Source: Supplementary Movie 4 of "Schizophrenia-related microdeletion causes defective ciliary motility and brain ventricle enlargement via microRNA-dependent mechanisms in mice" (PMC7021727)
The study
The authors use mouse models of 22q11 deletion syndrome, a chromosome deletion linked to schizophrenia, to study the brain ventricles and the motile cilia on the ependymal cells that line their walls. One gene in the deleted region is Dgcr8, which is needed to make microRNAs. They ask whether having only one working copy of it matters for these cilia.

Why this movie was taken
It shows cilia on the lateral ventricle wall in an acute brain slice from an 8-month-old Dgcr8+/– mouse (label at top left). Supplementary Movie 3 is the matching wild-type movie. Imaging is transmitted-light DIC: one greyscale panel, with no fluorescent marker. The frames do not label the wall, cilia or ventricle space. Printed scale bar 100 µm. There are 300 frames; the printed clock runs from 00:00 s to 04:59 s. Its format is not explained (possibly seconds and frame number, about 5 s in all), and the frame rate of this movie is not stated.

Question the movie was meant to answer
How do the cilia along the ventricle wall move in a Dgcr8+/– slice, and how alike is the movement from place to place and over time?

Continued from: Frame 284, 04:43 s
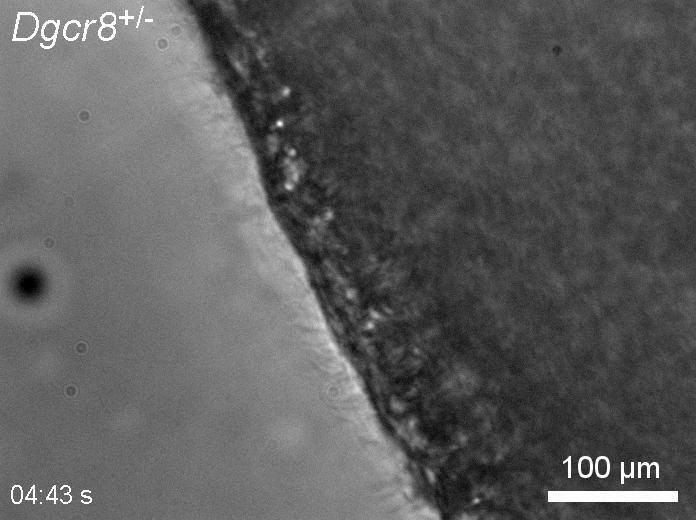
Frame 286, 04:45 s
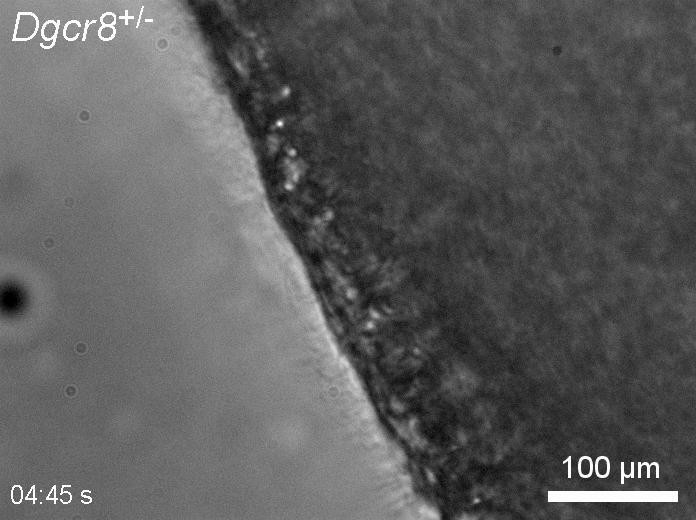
The fluid now carries the dark body slightly back toward the lower wall while still taking it outward, to roughly 210 µm from the ependyma. Its path first ran toward the upper wall, then straight out, and now bends past that line, as the fainter bodies did earlier. A repeated arc of this kind shows a steady curved current; recirculation is a good fit, although a curving bath current remains possible. The body covers about 9 µm in each frame step, roughly 19 µm in total, so the slowing has levelled off. The alternating short and long steps did not continue, leaving uneven frame timing less certain.

The cilia complete another change of posture. Shafts extended between the middle and lower wall at 04:43 drop to a low, soft fringe by 04:45, while short parallel strands remain visible near the lower end. Upper streaks blur into a broader fringe. With the tissue beneath fixed, this extension and return within a few frames fits a rapid dynein-driven stroke, timed locally.

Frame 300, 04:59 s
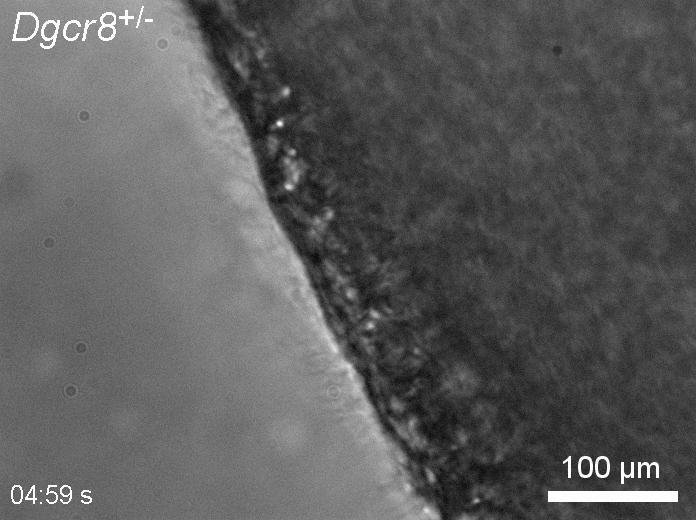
The ependymal cilia keep beating to the end of the recording, and the amount of movement at each place is as large at the end as at the start. Upper tufts pass from a mottled fringe to fine, near-parallel streaks at 04:50, longer wispy shafts at 04:52, and a curled, mottled fringe by 04:57-04:59. The gap between the middle-wall patches stays in place to the end, while the fringe at its base keeps changing. Lower shafts stand out at 04:50, then settle into a shorter, softer fringe by 04:59. The tissue beneath stays fixed, so locally timed dynein-driven bending remains the best explanation.

The fluid bends the dark body further back toward the lower wall, still outward, before it leaves view after 04:47. Its arc repeats the course of the two fainter bodies before it, so the current is steady, but its cause and the cilia's share are unknown.

Overall, one Dgcr8 copy supports sustained motility along this 8-month-old wall. The rhythm differs from stretch to stretch: the pattern repeats about every 9-12 frames on the middle wall, 20 on the lower wall and 16 near the lower end. True beat frequency needs a known frame rate, and whether this variation is abnormal needs more wild-type slices.

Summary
The lateral ventricle wall is lined by ependymal cells whose motile cilia reach into the fluid. In other work, ATP-driven dyneins slide microtubule doublets to bend each cilium, and aligned tufts push fluid along the wall. Here the fringe changes posture from 00:00 to 04:59 while the tissue beneath stays fixed, so the cilia are bending, most likely actively. Lower tufts extend, flatten and extend again (02:32-03:04). Upper tufts also revisit extended postures (03:10-03:48), but not in step. The hazier middle wall moves as much from frame to frame as the resolved tufts and has a rhythm of its own; the darker gap between its two patches is a lasting feature, not a stroke. The fluid moves as well. Faint shadows pass from the first 40 frames, and three clearer bodies (02:53-03:15, 03:35-03:58 and 04:25-04:47) each run toward the upper wall, turn outward and bend back toward the lower wall. The last slows from about 53 µm per frame near the tufts to 9 µm per frame some 200 µm away. No stretch stops beating.

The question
The movie answers this partly. Over time the movement is sustained: its size at each place does not decline. From place to place it differs. The pattern repeats about every 9-12 frames along the middle wall, 20 on the lower wall, 16 near the lower end and 5 at the extreme upper end, and each rhythm is shared over some 30-60 µm before it changes. The upper tufts between show little regular repeat. If the clock counts 60 frames per second, the 9-20 frame repeats would be about 3-6 Hz, but the frame rate is unstated and faster strokes could appear slowed by the sampling. The matching wild-type clip does not settle the comparison: its shafts are barely resolved, and a repeat stands out in only a few short stretches. The authors' legend calls beating here more disorganised than in wild type; these two clips alone do not let me confirm that or tie it to Dgcr8.

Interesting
1. Three bodies followed the same kind of arc, so the curved current is steady. Ciliary flow feeding a recirculating loop could explain it, as could bath flow, and near the wall the speed would be 2-3 mm/s at 60 frames per second, against about 22 µm/s beside ciliated rat explants (PMC10442439). Tracking many beads with perfusion off, before and after blocking dynein, would test this.

2. Neighbouring stretches keep different rhythms, perhaps because coupling through the fluid is weak between patches. In the upper tufts, fringe features also tend to travel away from a point in the middle of the tufts, toward the upper end on one side and the lower wall on the other, which could be waves of beating. I am fairly sure the patterns differ, less sure that true beat frequencies do. High-speed imaging at a known rate, with phase maps in both genotypes, would separate these.

3. Movement reaches roughly 20-30 µm from the wall, farther than the median ciliary length of about 9 µm in young mice (PMC10924229). Blur or tufts stacked through the slice depth are the likeliest causes; longer cilia are possible. My confidence is low. Acetylated-tubulin staining or scanning electron microscopy, by region and genotype, would measure length and density, and could also explain the hazy middle wall and its lasting gap.

